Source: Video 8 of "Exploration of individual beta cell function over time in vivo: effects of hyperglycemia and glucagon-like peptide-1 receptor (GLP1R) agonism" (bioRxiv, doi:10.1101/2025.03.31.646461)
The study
The authors graft mouse pancreatic islets into the anterior chamber of the eye of living mice and film calcium in individual beta cells through the cornea over days, in healthy hosts and in two models of type 2 diabetes.

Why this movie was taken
It is the first session (label "Day-0 HFHS"), 21 weeks after grafting, in an anaesthetised wild-type host on a high-fat-high-sucrose diet; blood glucose in this group was about 10-16 mM. The donor islet (Ins1Cre:GCaMP6f) carries the calcium sensor GCaMP6f in beta cells only (green, brighter when calcium rises). Some cells, infected with a PA-mCherry virus before grafting, serve as landmarks for finding the same plane again; magenta is presumably this signal, though the colour is not stated. Single confocal plane, one panel, recorded at 3 frames per second; blurred frames may have been removed. Printed clock 0 to 699.30 s (about 11.7 min). Scale bar 25 µm.

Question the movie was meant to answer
How does beta cell calcium behave over time and across the islet plane in a host on this diet?

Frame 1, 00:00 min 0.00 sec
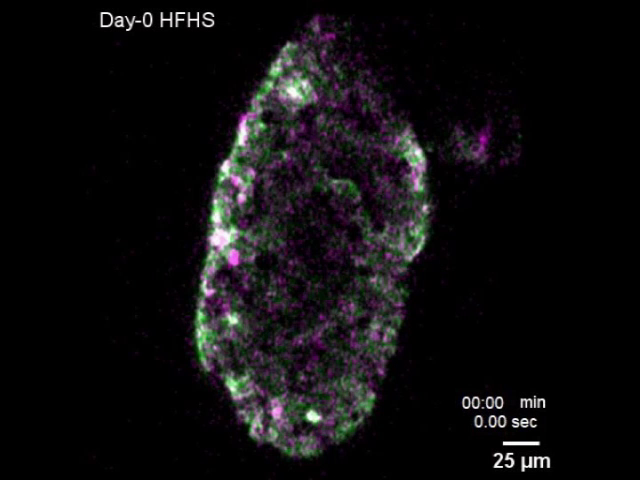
This grafted mouse islet, living in the anterior chamber of a host's eye, is a coupled population of beta cells that normally turns blood glucose into pulses of insulin. Glucose metabolism raises ATP/ADP, K-ATP channels close, the membrane depolarises, and calcium enters through voltage-gated channels to trigger granule release. Connexin-36 gap junctions spread depolarisation between neighbours, so in healthy islets calcium typically rises in waves or pulses across the tissue. GCaMP6f reports that calcium in beta cells only, while PA-mCherry probably marks the scattered landmark cells. At 10-16 mM glucose the drive to fire should be strong, so the recording asks whether cells in this high-fat-high-sucrose host still oscillate, and how far they do so together.

At this moment the beta cells of the rim, the upper-left patch and the right shoulder carry clear GCaMP6f signal, the interior is weak and patchy, and no wavefront is visible. The bright cells, including one near the lower pole, may hold higher calcium or simply more sensor. The dim core may also reflect light lost in deeper tissue, and its dark gaps could be vessels or non-beta cells. One frame gives no baseline, so it cannot tell a raised calcium phase from a trough.

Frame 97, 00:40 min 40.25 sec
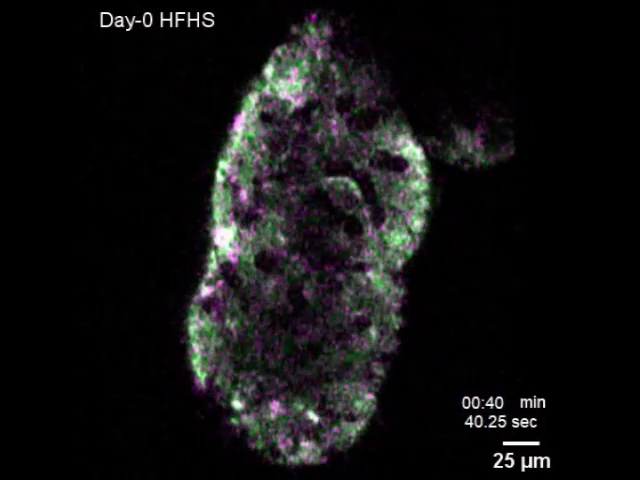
The beta cells show no islet-wide calcium pulse or travelling wave over these 40 s, but those of the right shoulder raise their calcium slowly. GCaMP6f there climbs steadily by roughly 40% at mid-shoulder, while the left flank and upper-left patch gain only 10-20% and the lower pole hardly changes. A smooth climb over tens of seconds, confined to one region, fits calcium rising on an already active background better than movement. The slope is too gentle for a wave.

Superimposed on it, the tissue jumps briefly, as host breathing or eye movement would cause. At the last moment the left-rim landmark shrinks and a waist appears at mid-islet, within about a second, so that frame should not be read as a change in the cells.

The bright cell near the lower pole stays bright through most of the interval, which fits high sensor content or sustained calcium better than a brief spike. The interior gaps become rounder and better defined, including a curved one beside the central arc. They are probably capillaries that revascularised the graft, through which beta cells sense glucose and deliver insulin, although unlabelled non-beta cells could account for some.

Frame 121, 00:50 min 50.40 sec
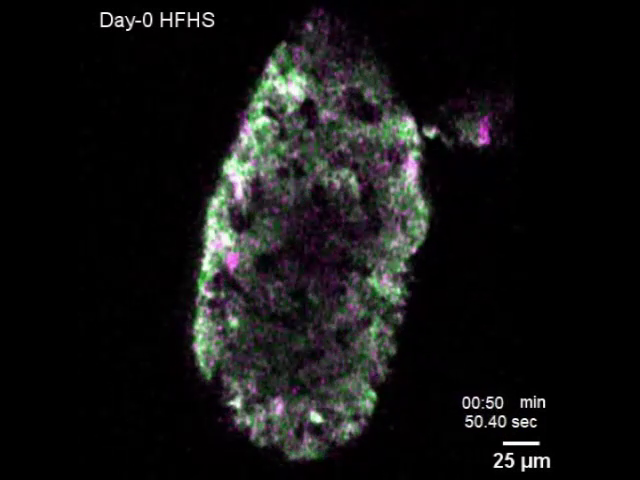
The beta cells still show no coordinated calcium pulse in these 10 s: no GCaMP6f front crosses the islet, and the rim-high, core-low pattern persists. The upper half looks somewhat brighter at the end, but there the islet is being cut at a different depth. A PA-mCherry-marked cell beside the left flank appears within about a second and then stays, and others emerge late at the right shoulder and in the adjoining tissue. A protein that does not sense calcium cannot be made that fast, so these cells moved into the plane, probably through the host's breathing or eye movement.

The curved gap fades, returns and finally fills in, as expected of a fixed, probably vascular channel cut at changing depths; its earlier sharpening need not have been a change in the vessel. The cell near the lower pole remains bright, so it still lacks the fall expected after a brief calcium spike. Sustained high calcium or abundant sensor remains possible, and slow oscillations lasting minutes cannot yet be excluded.

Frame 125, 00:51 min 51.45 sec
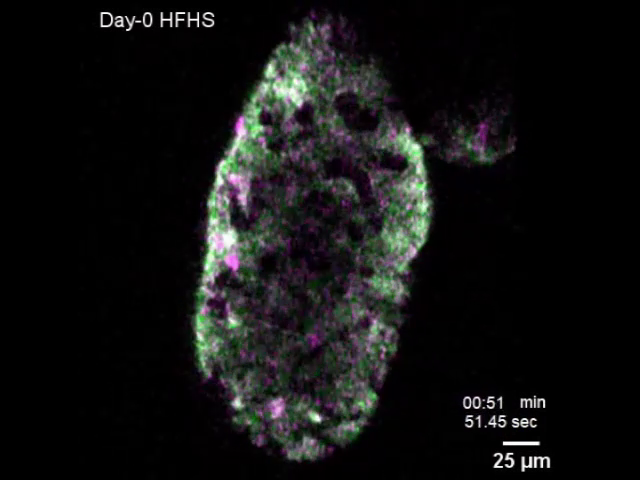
The beta cells show no identifiable calcium event in this second. The graft has instead moved back to a depth close to one sampled earlier. The curved gap beside the central arc has reopened, and gaps under the right shoulder and in the upper islet are sharper. Meanwhile the PA-mCherry-marked cell at the right shoulder drops out and another stands out on the upper left rim. Tissue cannot remodel that fast, so these are fixed structures entering and leaving the plane.

The curved gap is roughly 10 µm wide and elongated, which suits an islet capillary. The larger two-lobed gap above it, about 25-30 µm across, is wide for one capillary and may be a dilated vessel, a branch point or a cluster of non-beta cells.

GCaMP6f stays high along the rim and low in the core. The cell near the lower pole looks smaller, but with the plane moving this cannot be read as falling calcium.

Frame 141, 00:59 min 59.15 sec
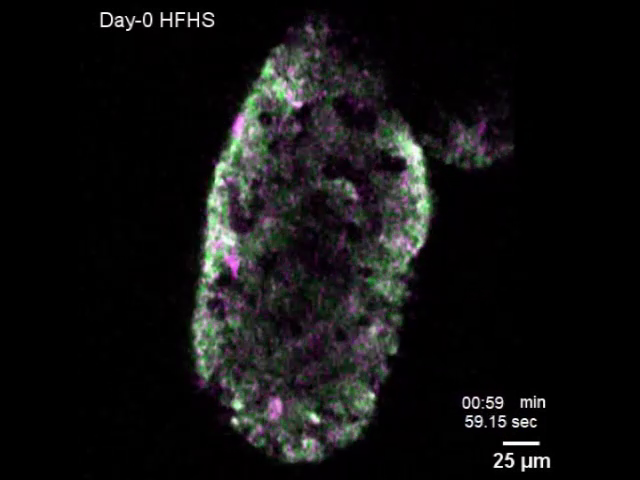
The beta cells pass another 8 s without a shared calcium pulse: no GCaMP6f front crosses the plane, and no group of neighbours rises and falls together. The best candidate for local activity is a small cluster on the left flank, just above the PA-mCherry-marked landmark cell. It is brightest around 53-54 s and dimmer by about 57 s. A calcium transient of a few seconds is plausible, but the landmark and the nearby rim shift at the same time, so a change of depth explains it equally well.

The landmark itself stays in view throughout, so the plane wanders around a similar level. A hooked gap inside the left flank becomes clearer as the curved gap beside the central arc becomes less distinct, which fits capillaries threading through the islet at different depths.

The small bright cell near the lower pole persists, arguing further against a brief spike. With nearly a minute covered, fast islet-wide pulsing looks less likely, but oscillations lasting minutes remain untested.

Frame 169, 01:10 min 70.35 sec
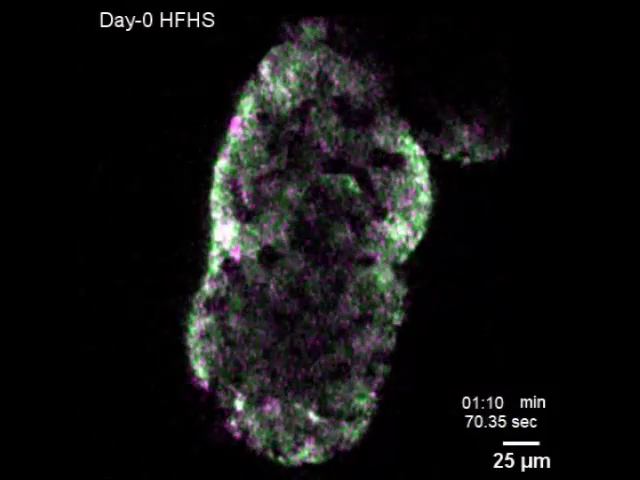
The beta cells still produce no islet-wide calcium wave. The left-flank cluster I flagged as a possible transient is bright again near 63-64 s, weaker at 66-67 s and brightest at 70 s. Each time the PA-mCherry channel appears to strengthen there too, leaving the spot nearly white, and the neighbouring landmark cell shrinks and shifts. A pure calcium rise should lift GCaMP6f alone, so this probably reflects changing depth, which weakens the case for a transient. A patch on the right flank brightens at the same final moment, but it is no firmer evidence of linked activity.

The waist at mid-islet appears within 3 s, with the lower half offset to the left. Tissue motion during the scan, or a new depth, explains this better than contraction.

The curved gap now forms a continuous, bent channel about 60 µm long and under 10 µm wide, supporting a capillary over non-beta cells. The lower-pole cell fades around 67 s and returns, so its apparent constancy depends partly on the plane.

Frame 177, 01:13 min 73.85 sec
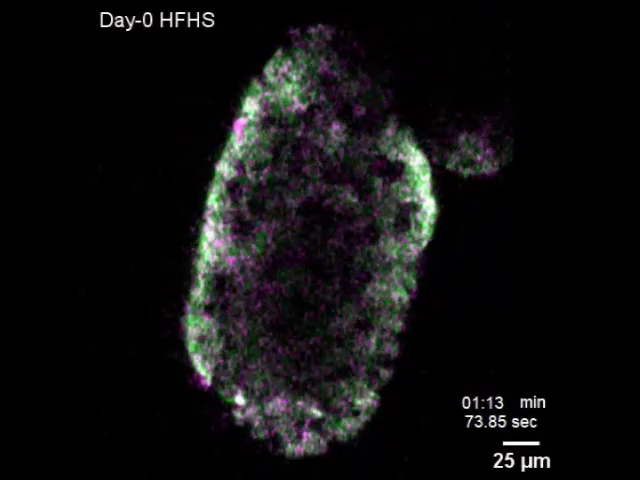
The beta cells show no coordinated calcium fall here, although the islet core darkens over about 3 s. GCaMP6f and PA-mCherry fade there together, while the right-shoulder rim stays bright and the capillary-like channel first breaks into separate gaps, then blurs away. A calcium trough should dim GCaMP6f alone, so the plane has probably moved deeper, where overlying tissue scatters more light from the core than from the edge. This strengthens the optical explanation for the rim-high, core-low pattern; it is not good evidence that peripheral cells are more active.

The left-flank cluster loses its bright spot within 1.4 s. GCaMP6f could report so quick a fall, but the overlapping PA-mCherry signal drops too, again favouring depth. The waist disappears as quickly, supporting motion over contraction. The lower-pole cells fade near 73 s and reappear a second later, too soon after a plane shift to count as calcium pulses.

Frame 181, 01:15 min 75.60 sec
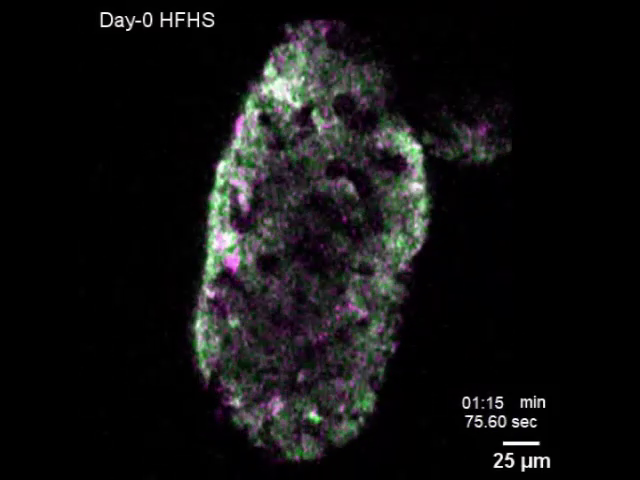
The beta cells again show no coordinated calcium rise. The core regains signal within 1.75 s, but this is the reverse of the dimming just before it, and the tissue architecture returns too: the bent, capillary-like channel beside the central arc reopens, rounded gaps reappear in the upper islet, and the left-flank landmark cell strengthens in PA-mCherry. A calcium wave could not restore vessels and landmarks, so the plane has most likely moved back. The right-shoulder rim weakens as the core recovers, again fitting a new depth better than shared excitation.

One correction: I leaned too heavily on both channels changing together. The second signal is diffuse across the islet, not confined to scattered landmark cells, so it may include autofluorescence or GCaMP6f bleed-through; the returning structures are stronger evidence of movement.

Near the lower pole, one cell becomes brighter and more GCaMP6f-dominated while its left neighbour fades. Local calcium activity is possible there, but unproven across this shift.

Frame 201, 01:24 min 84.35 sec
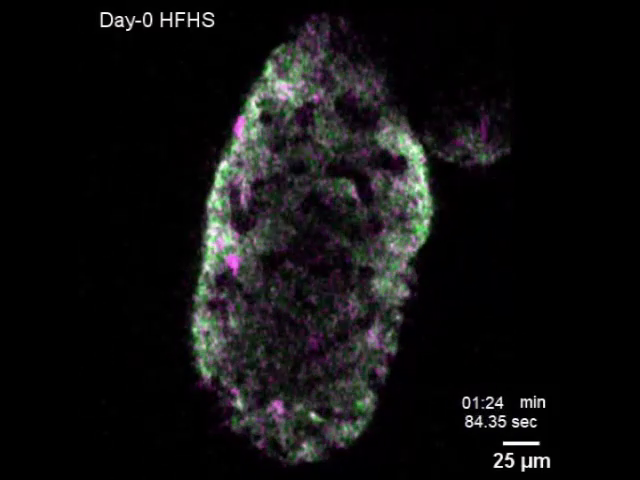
The beta cells show no shared calcium rise in these 9 s, and this stretch tests that better than most: the PA-mCherry-marked cells on the upper left rim and left flank stay in view, and the curved, capillary-like channel never closes, so depth varies less than before. In other islets, waves often travel at tens of micrometres per second or faster, and calcium then stays raised for seconds, so a full pulse should show here. The islet is therefore probably within one phase of a slow oscillation, or holding calcium steady; absolute GCaMP6f brightness cannot say whether that level is high or low.

The upper left patch is bright until about 79 s, then dimmer. A local calcium fall is possible, but the upper outline and gaps also change. The lower-pole cell shrinks to a thin streak after an uneven decline, with no clean transient, so the local activity I suggested there gains no support. The channel's changing bends near the right-shoulder gap hint at one branching vessel.

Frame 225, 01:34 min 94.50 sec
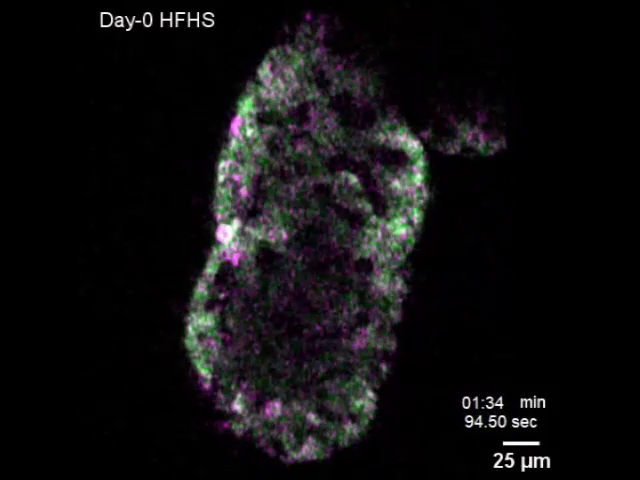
The beta cells go another 10 s without a coordinated calcium pulse, while GCaMP6f starts to slip. The lower pole is down by about a fifth, and the right shoulder and left flank by about a tenth, too little yet to separate easing calcium from a slow drift of the plane.

The fast changes follow depth. Near 85 s the upper half brightens and a point on the lower right rim flashes, but PA-mCherry-marked cells surface at the right shoulder and in the adjoining tissue at the same moment, and all of this reverses about a second later. The flash could be a brief calcium spike, though a cell crossing the plane explains it as well.

At the end the waist returns, with the lower half again offset to the left and the left-flank landmark smaller. The doubly labelled spot above that landmark returns too, now resolved as a ring about 10 µm across. It is probably one cell with cytoplasmic signal around a dim nucleus, seen when motion brings back this configuration, so its brightening near 70 s is even less likely to have been calcium activity. The lower-pole cell is lost by 89 s and only faintly regained, so it cannot show sustained calcium.

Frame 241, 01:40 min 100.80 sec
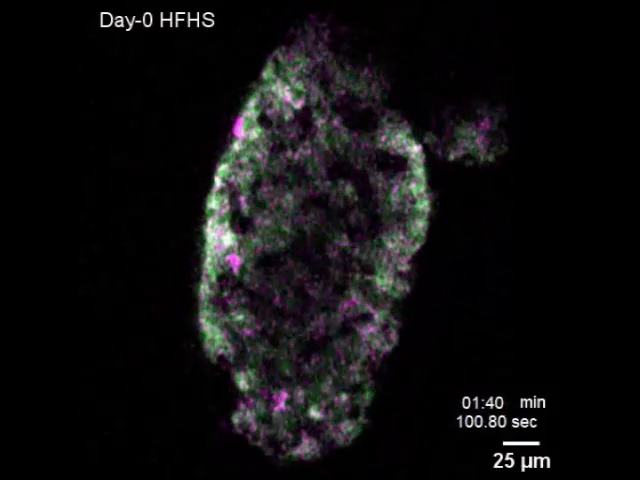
The beta cells again show no calcium front or shared pulse in these 6 s. The waist and the ring-shaped cell above the left-flank landmark vanish within about a second, as that landmark itself enlarges. This supports my reading that the ring is a fixed cell caught only at certain depths, and not one that has just fallen quiet.

The lower core is slightly better filled from about 98 s, which alone could suggest a slow local calcium rise. However, the channel beside the central arc blurs at that moment and partly recovers a second later, and by the end a notch cuts the lower left rim. The lower half is therefore probably sampled at a new level, or was displaced during the scan, while the two left-side PA-mCherry landmarks hold their places.

A small bright cell near the lower pole stands out again by 99 s and persists. It may be the one lost earlier, so its return is more likely re-entry into the plane than renewed firing.

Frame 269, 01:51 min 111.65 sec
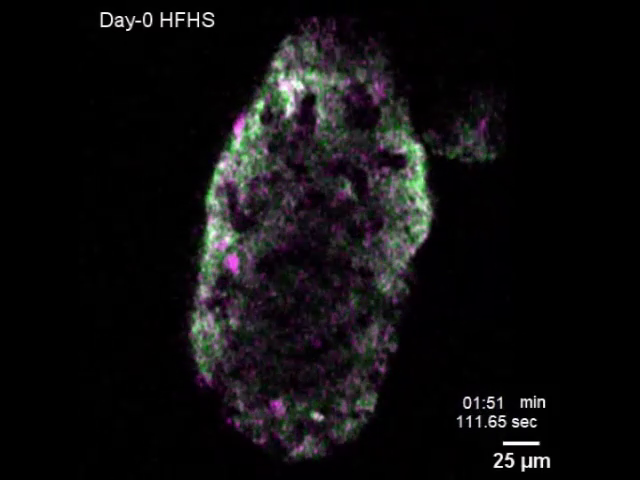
The beta cells of the upper left patch probably fluctuate on their own in these 11 s, without an islet-wide pulse. GCaMP6f there is bright at 104-105 s, falls by about half at 107-109 s, and is bright again by 111 s, a swing of about 7 s that neither the right shoulder nor the lower half follows. The upper gaps hold their places through it, so a local calcium rise and fall explains it better than a new depth. The second channel brightens too, but its diffuse part rises and falls with GCaMP6f wherever the islet brightens, so it probably contains sensor signal and does not argue for movement.

Meanwhile calcium appears to ease elsewhere. The lower pole and lower core have lost roughly a third of their signal, and the left flank is slipping as well. The lower half is where landmarks come and go most, so a slow drift in depth there could contribute.

The notch in the lower left rim disappears, as a brief displacement would. The small cell near the lower pole remains visible, strong in both channels, which could mean autofluorescence or dense sensor, so its steadiness need not mean sustained calcium.

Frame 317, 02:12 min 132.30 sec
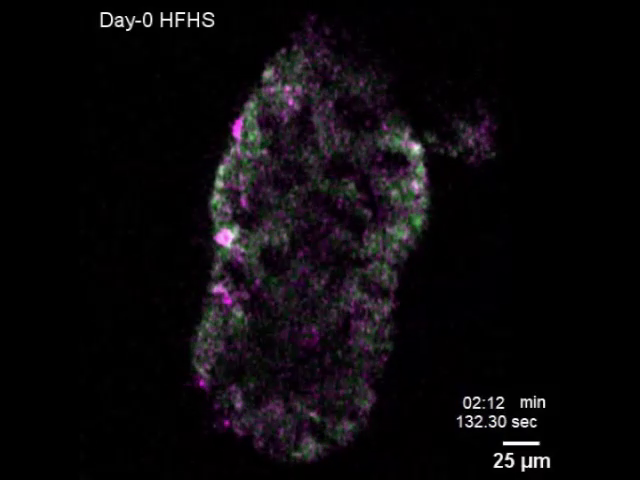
The beta cells now let their calcium fall together, in an order. GCaMP6f drops to about half at the lower pole near 105 s, at the left flank and upper left by about 118-127 s, and at the right shoulder only near 132 s. The upper gaps stay in place and both left-side PA-mCherry landmarks stay strong, so a general loss of light or a wholly new depth does not explain it. The diffuse second signal also weakens, as sensor signal leaking into that channel would. Calcium leaving a sustained raised phase fits best.

Short regional rises ride on the fall. The upper left patch brightens again near 116 s and from about 126 s, and the upper half is bright at 128 s. The left flank is bright at 130.5 s as the patch fades. This looks like a weak wave passing from the upper left down the flank, but the graft shifts at 128-129 s, so the sequence is only probable. The right shoulder has its own one-frame flash at 123 s.

At the end the waist and the doubly labelled left-flank cell return together, as before, so that last frame's shape reflects motion. No calcium front crosses the whole islet.

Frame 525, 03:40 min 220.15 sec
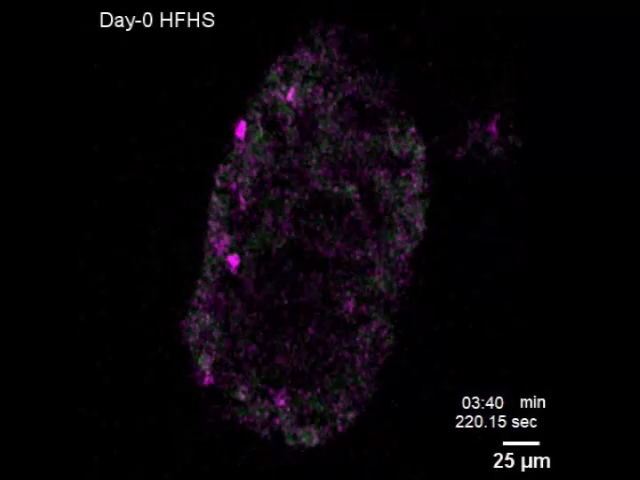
The beta cells settle into a low-calcium phase together and stay there. GCaMP6f along the left flank and upper left is near its floor by about 150 s, whereas the right shoulder keeps sinking until about 190 s, so the cells that had climbed longest also fell last. After that the plane is quiet, with only a small, brief rise in the upper left patch near 214 s. No wave crosses the islet.

The upper-half gaps remain in place and both left-side PA-mCherry landmarks stay strong, so the cells have not simply left the plane. The rim loses so much GCaMP6f that the rim-core contrast flattens. In the lower half a marked cell appears on the left rim from about 150 s, so slow movement in depth may exaggerate the loss there.

Closure of voltage-gated calcium channels as the coupled cells repolarise, with calcium pumped out, would give this silence after a long active phase, but that is inference. The loss after a long period of rising or steady signal is unlike simple bleaching, which should have begun at once; a later recovery would settle it.

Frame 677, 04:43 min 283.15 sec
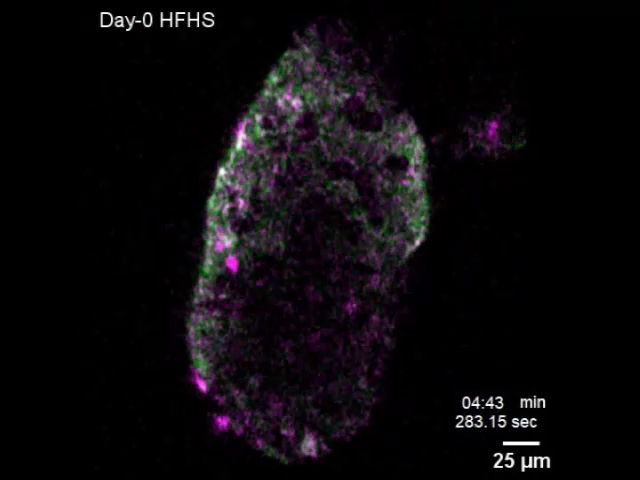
The beta cells break their silence with travelling calcium waves. At about 230 s a rise starts in the upper left patch and runs down the left flank within 2.5 s, roughly 50 µm/s, then dies by 236 s without reaching the right side: an abortive wave. At 243 s the right shoulder fires, and the front passes over the upper pole to the upper left patch by 245 s and the left flank by 248.5 s, as the shoulder is already fading. The right shoulder brightens again by about 260 s. A larger wave begins along the left flank at 266 s and reaches the right shoulder 2-3 s later, and by 282 s the whole upper half rises within about two seconds.

The gaps and landmarks keep their places while the front passes, so this is calcium, not motion. The speed lies within the 20-200 µm/s reported for islet waves (PMC3554663), as expected when gap junctions carry depolarisation from cell to cell. The starting site changes sides, so no single leader region drives every wave.

The recovery shows that the earlier fall was not irreversible bleaching. The lower core and lower right flank join little, so the waves are incomplete in this plane, although poor light from the core hides some cells.

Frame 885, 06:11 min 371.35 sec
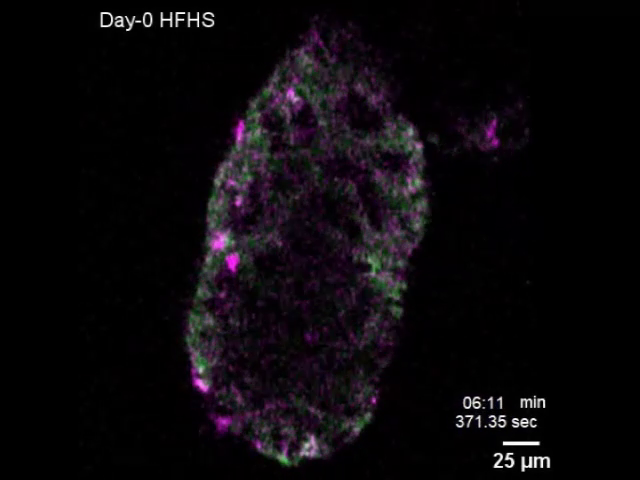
The beta cells now fire repeated calcium waves, with crests near 286, 303, 318, 331, 345, 356 and 366 s, roughly one every 10-17 s. Each region stays bright for several seconds and falls back before the next crest, so this is a train of pulses and not one sustained phase. Such spacing matches the fast, burst-driven oscillations known from other islets, usually put down to calcium feedback on ion channels (PMC8021717), rather than minutes-long metabolic cycles.

The waves take different routes. Several start at the right shoulder or along the left flank, which fire within a second or two of each other, and some regions lag by several seconds. The one near 360 s starts on the lower right flank and lower pole, reaches the left flank at 361-362 s, the right shoulder at 364 s and the upper left patch at 366 s. Most of the visible upper half joins the larger waves, but the lower core stays dim throughout.

At 371 s the upper half lies in the trough after the last crest, while spots on the mid and lower right flank are brightening again. The upper gaps keep their pattern from crest to crest, so neither the crests nor this trough needs a change of depth.

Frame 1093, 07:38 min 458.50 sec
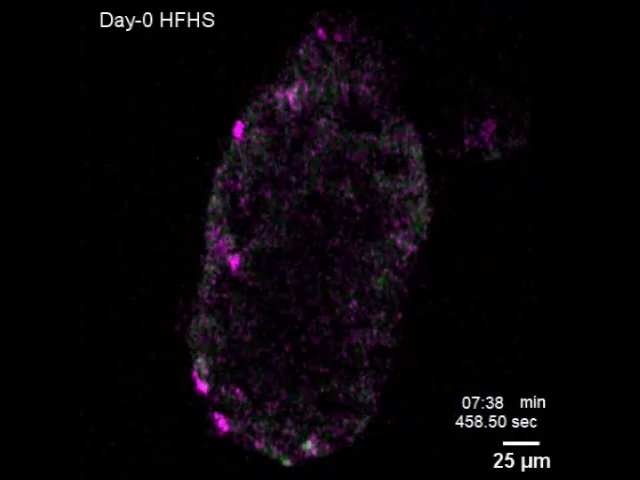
The beta cells fire fewer, more widely spaced calcium waves and then fall silent between them. Near 373 s a wave runs up the right flank to the shoulder and upper pole but leaves the left flank largely dark, so it fails part-way. Near 379 s the next begins at the lower right flank, reaches the left flank by 381 s and the right shoulder and upper left by 383 s, and involves nearly the whole visible plane before ending by 388 s; the brightness at 386 s is its tail.

After some 12 s of quiet another wave starts at the lower right flank and lower pole at 401 s and can be followed around the rim: right shoulder 402.5 s, upper pole 404 s, upper left patch 405.5 s, left flank 406 s. Silence follows for almost 30 s. At 436 s the lower right rim brightens weakly, the right shoulder fires at 441.5 s, and a fainter front reaches the left flank by about 445 s. About a quarter of the visible islet responds. The plane is quiet again at 458 s.

The landmarks stay put as the front passes. Three of the four waves start in or near the same lower right cells, a temporary leader region. Longer pauses and shrinking recruitment suggest falling excitability, though the cause is not visible.

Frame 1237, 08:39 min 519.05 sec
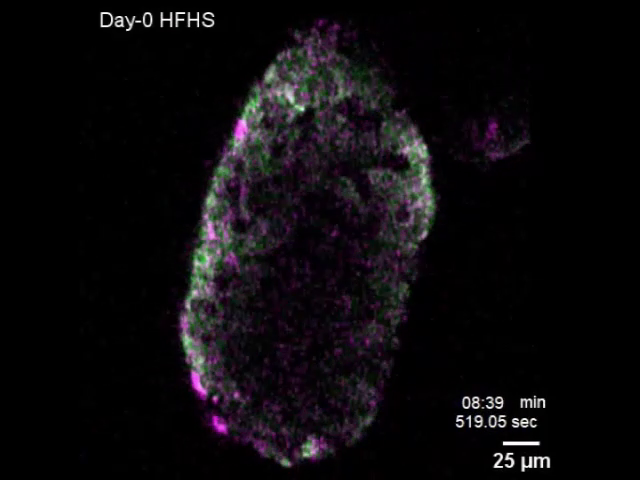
The beta cells fire three more calcium waves in this minute, cresting near 472, 497 and 520 s, with silent troughs at about 488 and 508-512 s. The first starts at the right shoulder at 467.7 s, crosses the upper pole at 469 s and reaches the upper left patch and left flank by about 470.5 s. The lower left rim is the last to brighten, as the shoulder fades. The next two start on the opposite side: the left rim fires at 493 s and again at 514 s, and the right shoulder follows within one to two seconds. At 497-498 s the lower right flank and lower pole join weakly and late.

The dip at 508 s is therefore the pause between two waves, not a loss of focus. The gaps look sharper at each crest because the beta cells around them brighten, while the gaps themselves hold their places.

The changing origin means that the cells which lead one wave follow in another. In 3D imaging of other islets, leading cells also sit at the periphery and change between oscillations (PMC11820133). The waves return every 20-25 s, each recruiting somewhat more of the upper half. The lower core remains dim, so whether its cells join cannot be judged.

